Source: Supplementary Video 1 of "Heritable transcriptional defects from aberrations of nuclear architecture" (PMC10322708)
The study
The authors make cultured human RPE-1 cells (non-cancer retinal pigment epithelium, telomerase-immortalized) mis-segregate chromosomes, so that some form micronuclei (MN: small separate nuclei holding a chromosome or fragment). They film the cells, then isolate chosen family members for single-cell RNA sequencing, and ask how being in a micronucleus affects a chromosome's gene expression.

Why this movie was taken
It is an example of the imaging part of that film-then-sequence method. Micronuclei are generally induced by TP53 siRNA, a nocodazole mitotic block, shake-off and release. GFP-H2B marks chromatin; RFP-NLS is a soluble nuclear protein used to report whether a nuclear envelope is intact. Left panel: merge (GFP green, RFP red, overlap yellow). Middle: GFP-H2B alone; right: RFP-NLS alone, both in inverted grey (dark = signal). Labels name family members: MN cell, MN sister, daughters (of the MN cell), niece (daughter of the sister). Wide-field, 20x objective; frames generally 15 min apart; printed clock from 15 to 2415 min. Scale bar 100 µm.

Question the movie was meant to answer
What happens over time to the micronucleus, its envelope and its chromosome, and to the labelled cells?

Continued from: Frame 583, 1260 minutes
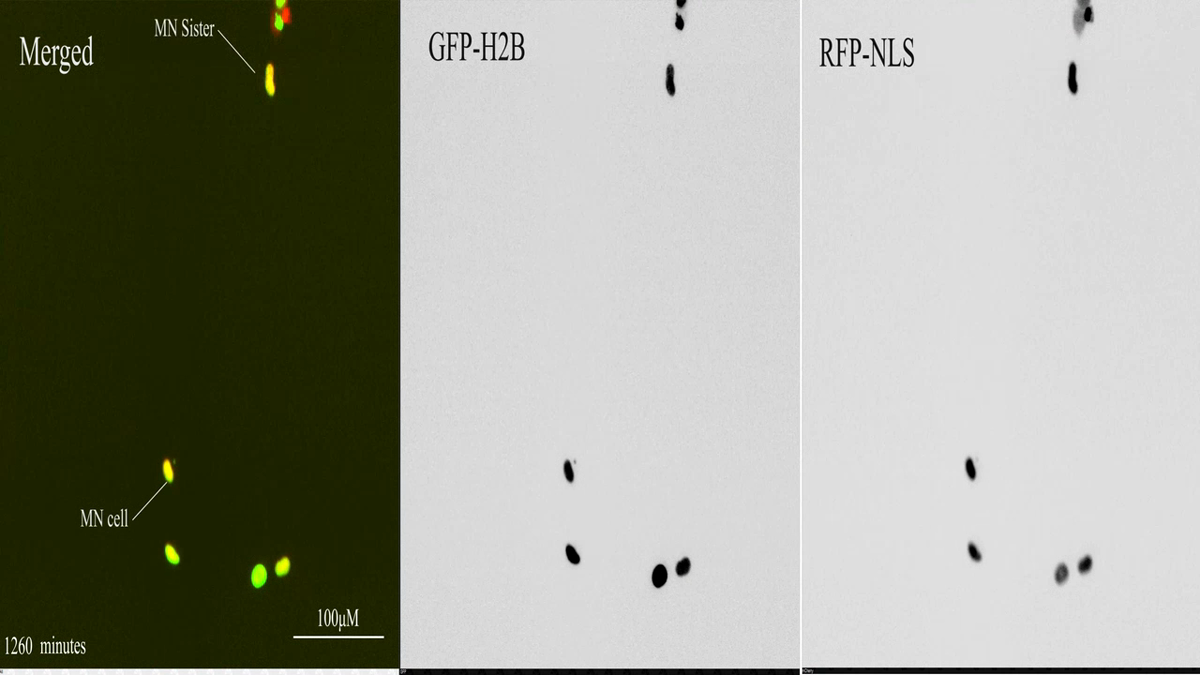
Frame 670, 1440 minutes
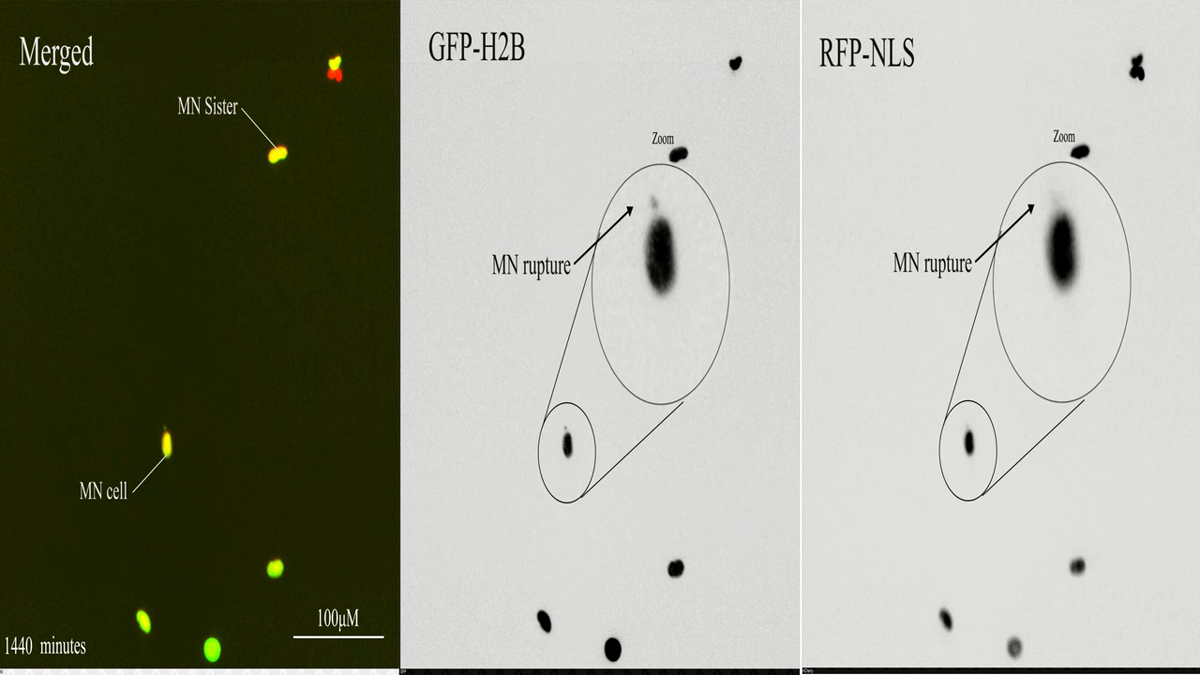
The MN cell still carries its micronucleus about 24 hours after mitosis, and its envelope is probably starting to fail. The speck moves from the flank to the sister-facing tip by 1290 minutes, stands well clear of it around 1305-1350, then draws closer by 1410, so it travels with the cell but remains separate. While it is clear, a weak RFP-NLS spot still sits over the H2B, above the cytoplasm around it, so the micronucleus had kept some import for most of this long interphase. By 1440 minutes the RFP-NLS there is only a faint haze next to the bright nucleus, and the authors mark rupture from here; the signal has not yet gone completely. In other work, lost compartmentalization stops micronuclear functions and leads to DNA damage [PMC8605325], and the onset of rupture can be delayed until late in the cell cycle, depending on the trapped chromosome [PMC8605325].

Neither labelled cell has divided. The sister reverses, crawling about 55 µm back toward the MN cell.

The newcomer's division is supported by separate nuclei holding RFP-NLS again by 1290 minutes. One probable daughter leaves; the other carries the RFP-NLS-rich lobe, favouring an inherited cytoplasmic aggregate.

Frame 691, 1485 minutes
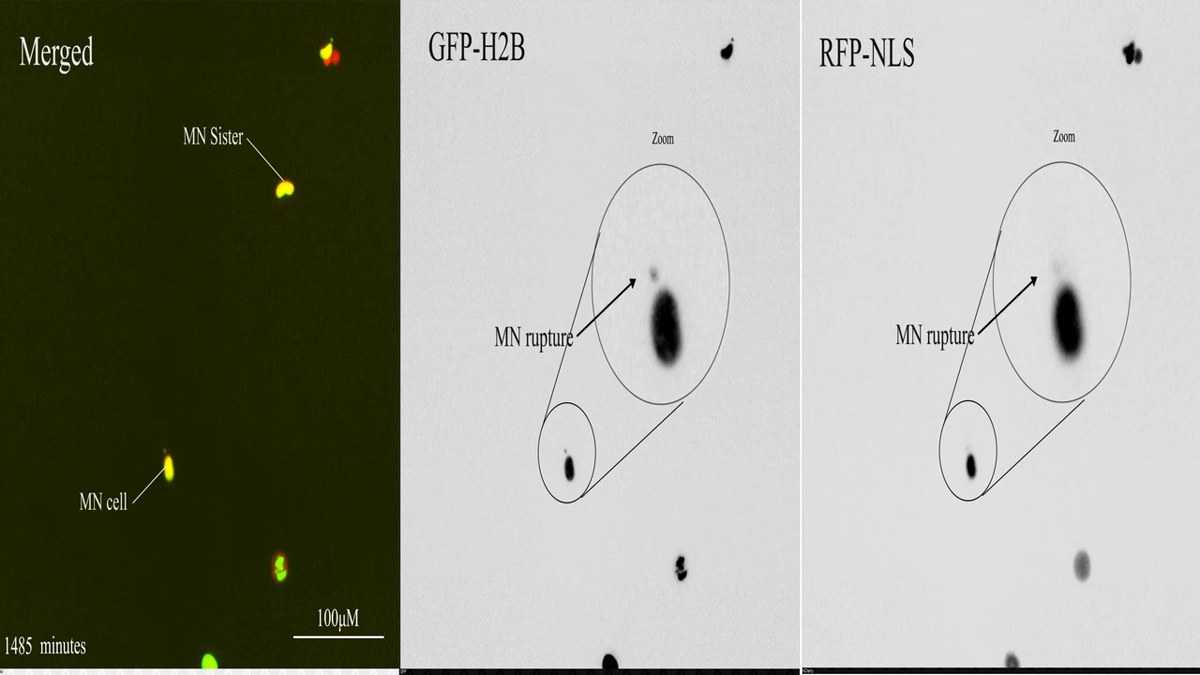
The MN cell still keeps its micronucleus outside the main nucleus. As the nucleus shifts about 15 µm away from the sister-facing side, the H2B speck trails its tip, first close, then with a clear gap. A weak RFP-NLS haze remains over the speck, plainer when they are apart, and it stands above the rest of the cytoplasm, so it is not just cytoplasmic protein. Although the authors mark rupture here, the micronucleus has therefore not yet lost all its RFP-NLS, which would fit a failing envelope that is still emptying. The main nucleus stays full.

The H2B-rich neighbour below has entered mitosis and gives a useful comparison. Between 1440 and 1455 minutes its RFP-NLS spreads through a rounded cell while its chromatin compacts, as expected when the envelope breaks down. By 1485 minutes the chromatin lies in irregular clumps within a cell that is still round, possibly entering anaphase with stragglers, though cell death cannot yet be excluded.

The sister, still undivided, crawls about 25 µm toward the MN cell, but the MN cell moves the same way, so their gap hardly changes.

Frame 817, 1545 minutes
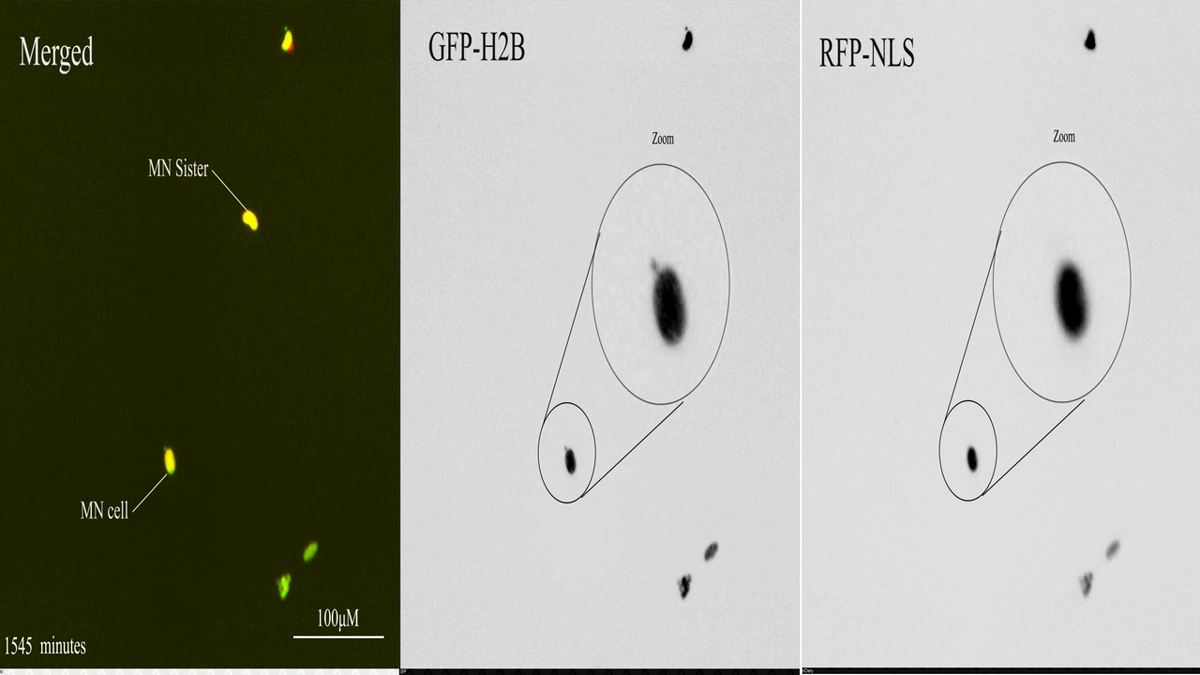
The micronucleus now loses its RFP-NLS. The weak signal over the H2B speck, steady at 1485 minutes, falls to about half at 1500-1515 minutes, while the speck's H2B holds and the main nucleus stays full. By 1545 minutes the speck is back against the nuclear tip and no RFP-NLS can be separated from the nucleus. Rupture, or complete failure of retention, is the likely reason; there is no sign of repair, and contact does not show fusion.

The H2B-rich neighbour below the MN cell has left mitosis and divided, making cell death much less likely. At 1500 minutes its chromatin is in separate masses and its RFP-NLS, evenly spread before, turns patchy, as expected when envelopes begin to re-form and import. By 1545 minutes two daughters lie about 35 µm apart, each with RFP-NLS matching its H2B. One nucleus is a smooth oval, the other irregular and clumped, probably because stragglers or scattered chromosomes were wrapped unevenly; separate micronuclei cannot be resolved. Their renewed import contrasts with the micronucleus.

Both labelled cells remain undivided. The sister crawls about 40 µm closer while the MN cell barely moves, so their gap now truly narrows.

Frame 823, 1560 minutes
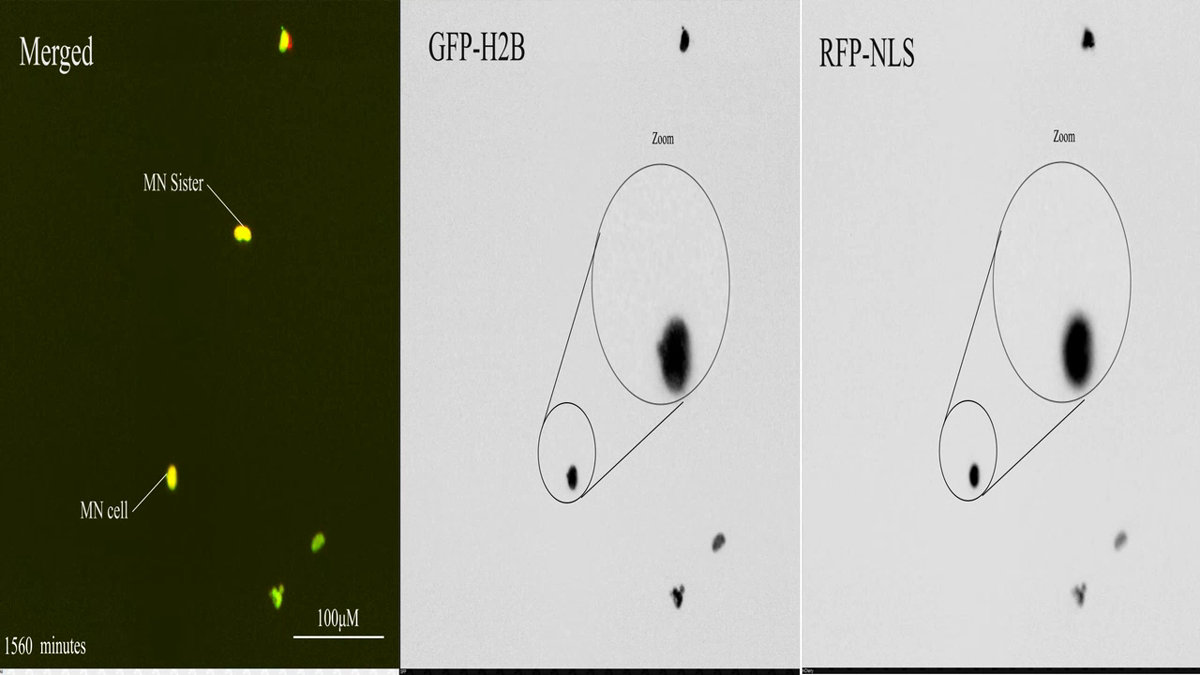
The MN cell's micronucleus is probably still outside the main nucleus, now pressed against its flank. As the nucleus moves about 10 µm away from the sister, the H2B speck disappears from the tip and a small H2B bump appears on the side. RFP-NLS has no matching bump and the main nucleus stays full. That fits a micronucleus that has lost its RFP-NLS, although nuclear glare could hide a weak signal, and contact does not show fusion.

The sister moves a similar distance in the same direction, so the gap hardly changes. Its nucleus is still notched and bean-shaped, as it was earlier in this approach, probably bent by the cytoskeleton during crawling, yet it keeps its RFP-NLS. Neither labelled cell has divided.

The neighbour's daughters separate from about 35 to 55 µm, as expected when new G1 cells re-spread and crawl. One nucleus stays lobed, and its lobes hold RFP-NLS, so the misshapen envelope is still importing, unlike the micronucleus.

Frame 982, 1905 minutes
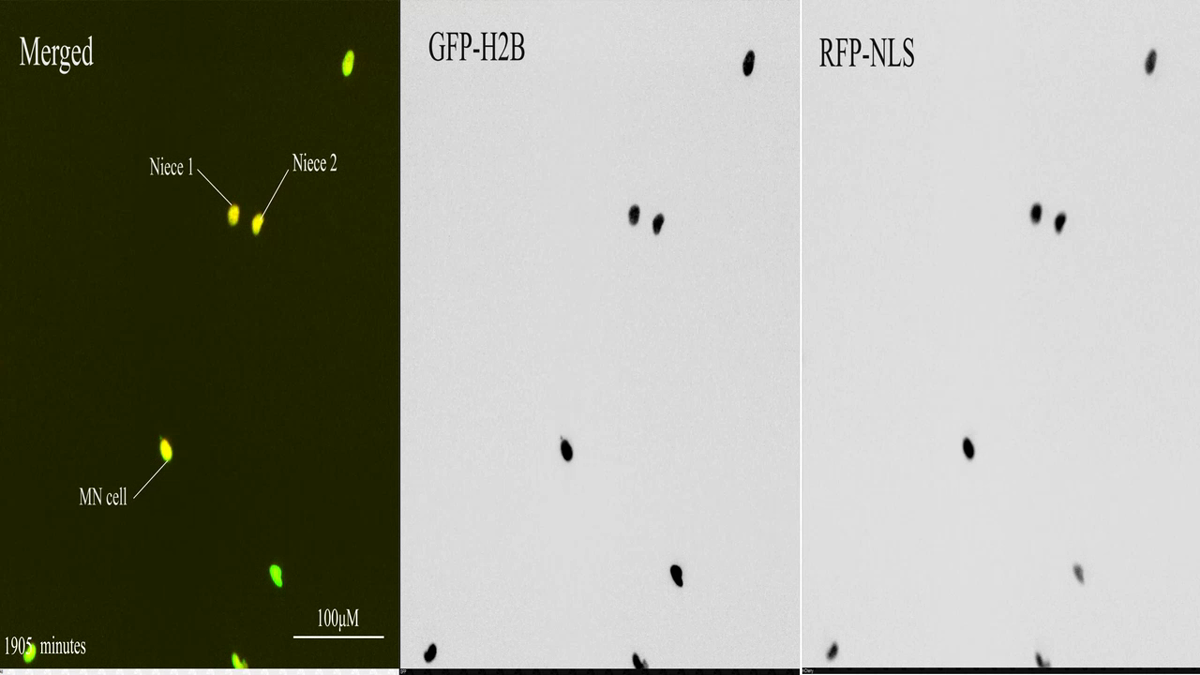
The sister has completed its cell cycle, dividing about 27-28 hours after the first mitosis, while the MN cell is still in interphase at 1905 minutes. The sister's nucleus is compact and full of RFP-NLS at 1620 minutes; by 1635 RFP-NLS fills a rounded cell around condensed chromatin, so the envelope has opened. At 1665 minutes two narrow H2B masses lie side by side within that RFP-NLS, as expected in anaphase, and by 1710 both nieces have concentrated RFP-NLS, so import has resumed. No micronucleus is resolvable in either. They spread to about 50 µm apart by 1785, then crawl back to under 30 µm.

The MN cell's delay could reflect DNA damage or chromosome imbalance, but ordinary variation between sisters could also explain it. Its main nucleus keeps RFP-NLS. The micronucleus shows as a small H2B nub on the end away from the sister around 1635-1725 minutes, then works round the flank and protrudes from the sister-facing tip again by 1890. There it has no RFP-NLS beyond the haze around the nucleus, although a spot was detectable at a similar distance earlier in this interphase. It is therefore still separate, and its envelope has probably stayed ruptured.

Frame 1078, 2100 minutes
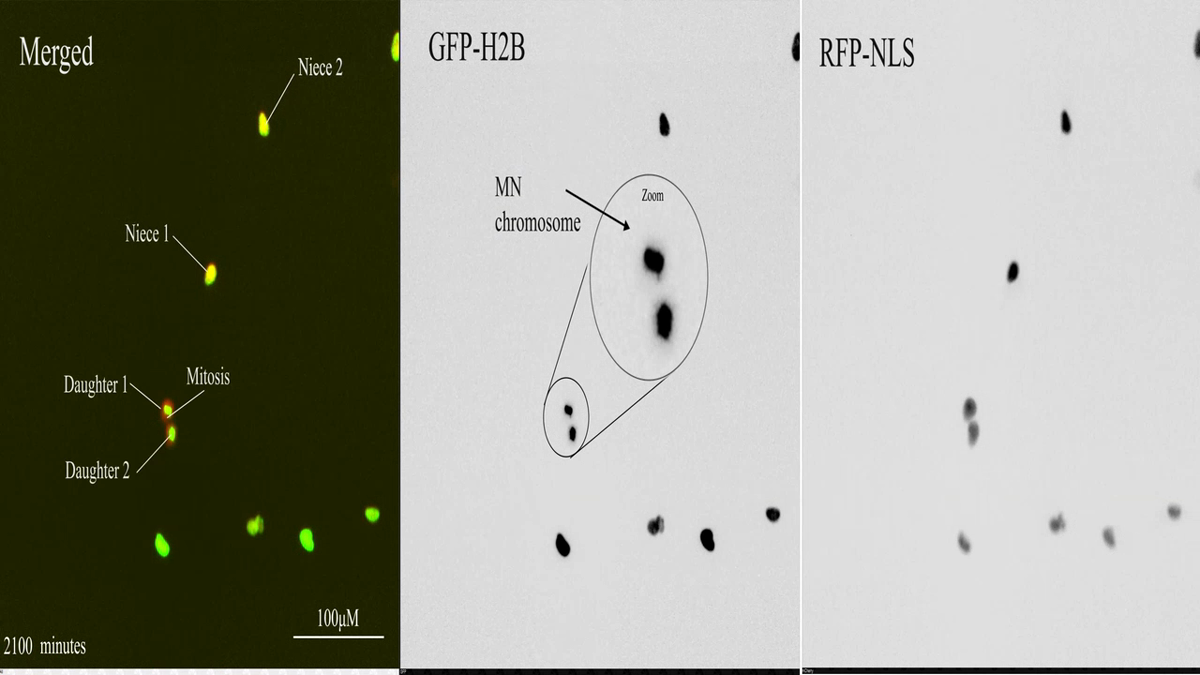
The MN cell has finally entered mitosis, about 34 hours after the first division and about 7 hours after its sister. Before that, its nucleus turns crosswise from about 1950-1965 minutes but stays an oval, without truly rounding. The micronucleus stands just clear of it until about 2040 minutes, with no RFP-NLS above the surrounding haze, then touches the nucleus. It therefore remained separate and ruptured or import-defective almost until mitosis.

By 2070 minutes the main envelope has opened: RFP-NLS spreads through a rounded cell and the chromatin becomes compact and ragged. The H2B speck is no longer distinct, so the chromosome has probably come close to or joined the main mass. By 2100 minutes two chromatin masses lie about 15 µm apart, each within a paler, broader RFP-NLS lobe, as expected in late anaphase or telophase before import resumes. The authors' arrow points to daughter 1's mass, but the chromosome cannot be told apart there, nor whether it was reincorporated.

The nieces crawl apart to about 115 µm, both keeping nuclear RFP-NLS.

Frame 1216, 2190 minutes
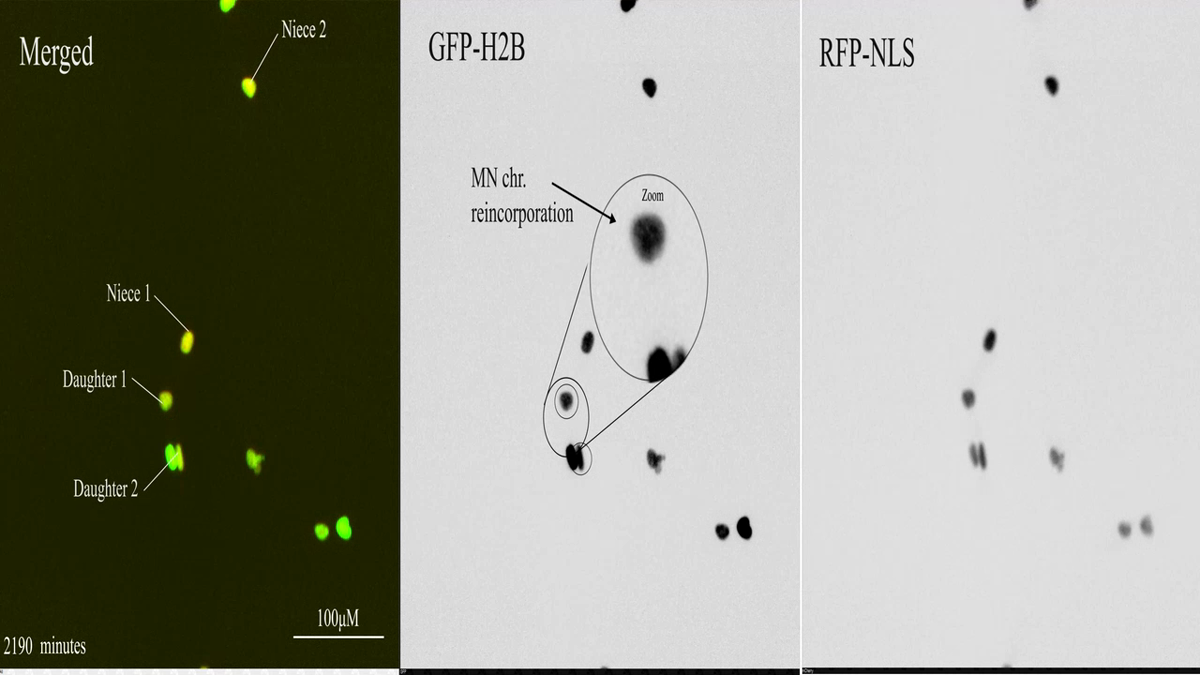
The MN cell's division is complete, and the micronuclear chromosome has probably been wrapped into a daughter's main nucleus. By 2160 minutes RFP-NLS, diffuse at 2100, is concentrated over the H2B of both daughters, so their envelopes have re-formed and are importing. No separate H2B speck is resolvable in either. The authors mark reincorporation in daughter 1, but the chromosome itself is unlabelled, and rejoining would not show that its damage or transcription has recovered. In other work, abnormal chromatin accessibility can last long after such a chromosome rejoins a nucleus [PMC10322720].

Daughter 1's nucleus becomes broader and paler in both signals by 2190 minutes, while daughter 2's stays denser. Matching dimming probably reflects decondensation and flattening, not rupture, since RFP-NLS remains nuclear.

The daughters nearly touch at 2160 minutes, then part to about 40 µm. The clock is held at 2190, but cells move at the end of the hold, so about one more 15-minute step has passed. Daughter 2 ends alongside an H2B-rich neighbour that crawled toward it, and niece 1 approaches to about 45 µm from daughter 1; shared RFP-NLS brightness cannot establish kinship, so continuous tracking matters before cell picking.

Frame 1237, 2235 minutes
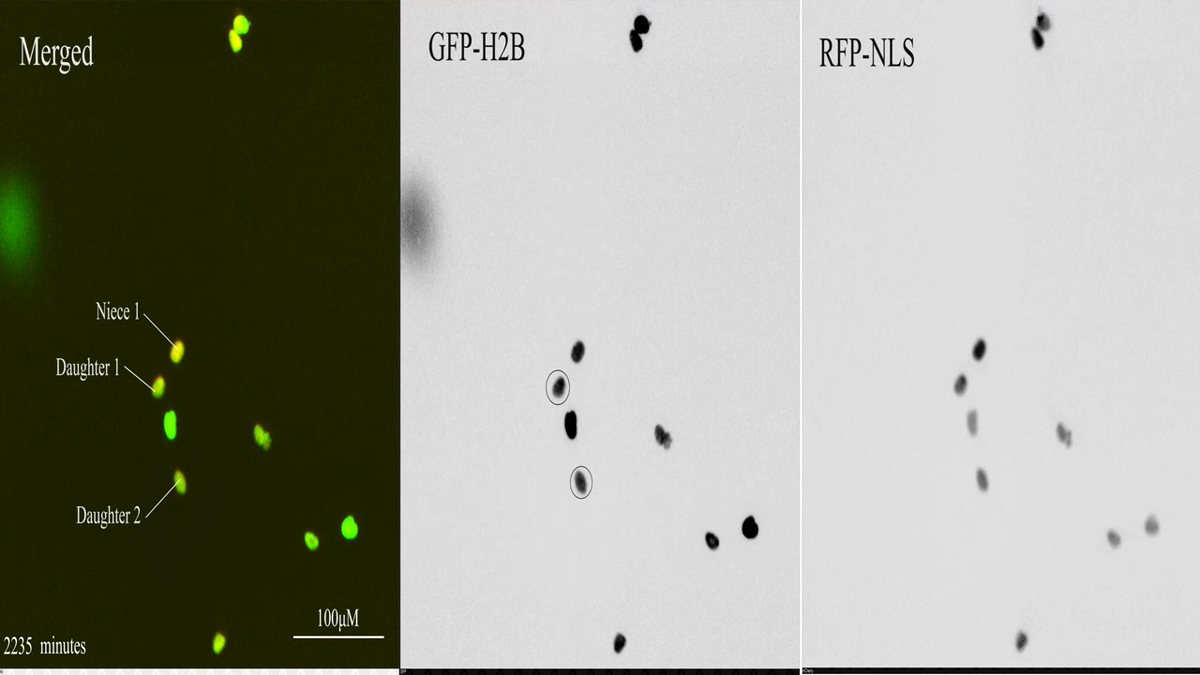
The MN cell's two daughters, in early G1, are crawling apart as they re-spread: their gap grows from about 40 to 65 µm, fastest early in the interval. Both keep RFP-NLS over their H2B, so their rebuilt envelopes are still sealed. No H2B speck separates from either nucleus, which fits the micronuclear chromosome lying inside a main nucleus, although one tucked above or below would be missed.

The H2B-rich neighbour slips past daughter 2 and ends between the daughters. Daughter 2, now clear of it, has become as pale as daughter 1. It was visibly denser at 2190 minutes, before the neighbour overlapped it, and its total RFP-NLS hardly changes, so its nucleus has probably flattened and decondensed a little later than daughter 1's. That brief lag gives no sign of an envelope defect.

Niece 1 closes to about 30 µm from daughter 1, while niece 2 moves away and ends against another nucleus. These cells are mixing regardless of kinship, so neighbours need not be sisters.

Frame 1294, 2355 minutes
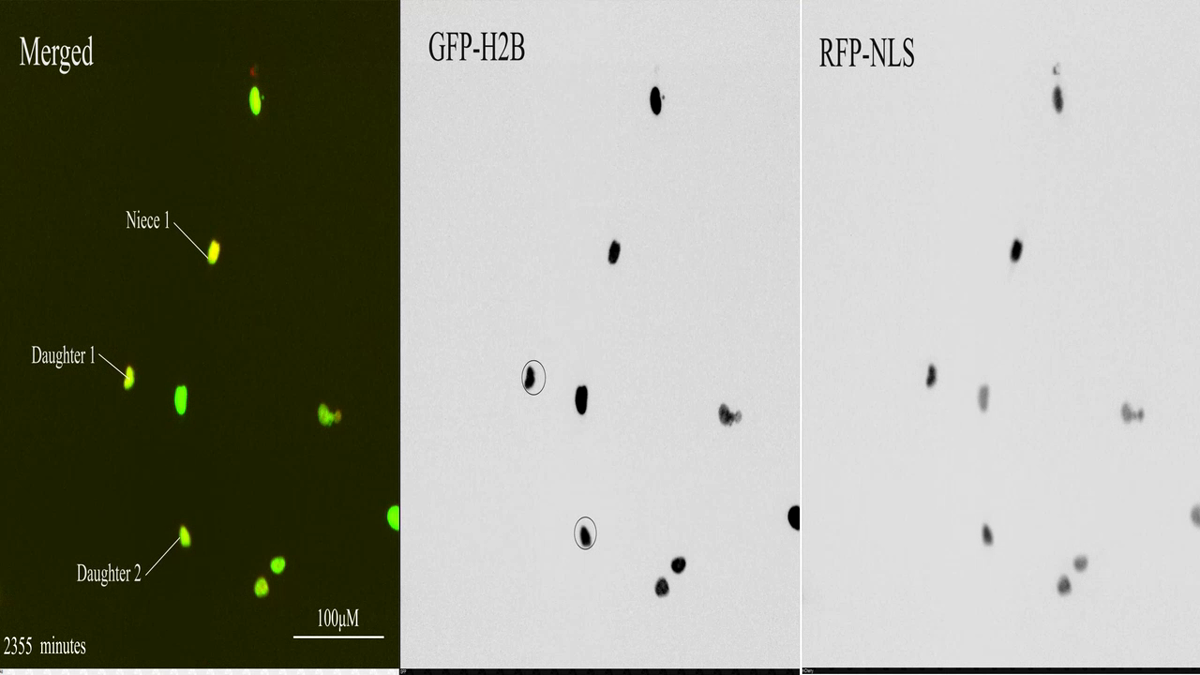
The MN cell's daughters keep dispersing as early G1 cells, and neither has shed a visible chromatin body. Their gap grows from about 65 to 120 µm as both crawl, each by roughly 30-35 µm, and both retain RFP-NLS over their H2B. About four hours after division, this still fits intact envelopes and the former micronuclear chromosome lying inside a main nucleus, though imaging cannot show which, or whether its transcription has recovered. Daughter 1's nucleus develops a notch in both signals, a change of shape without loss of RFP-NLS.

Niece 1 moves little until 2280 minutes, then crawls in bursts and ends about 125 µm from daughter 1, so their closeness was a passing encounter. Niece 2 is probably the RFP-rich nucleus that slides past an H2B-rich one and leaves the field by about 2295.

That remaining H2B-rich cell has a tiny H2B speck beside its nucleus without clear RFP-NLS, possibly another import-defective micronucleus. It also trails an RFP-NLS body lacking H2B, more likely an aggregate or debris than a micronucleus.

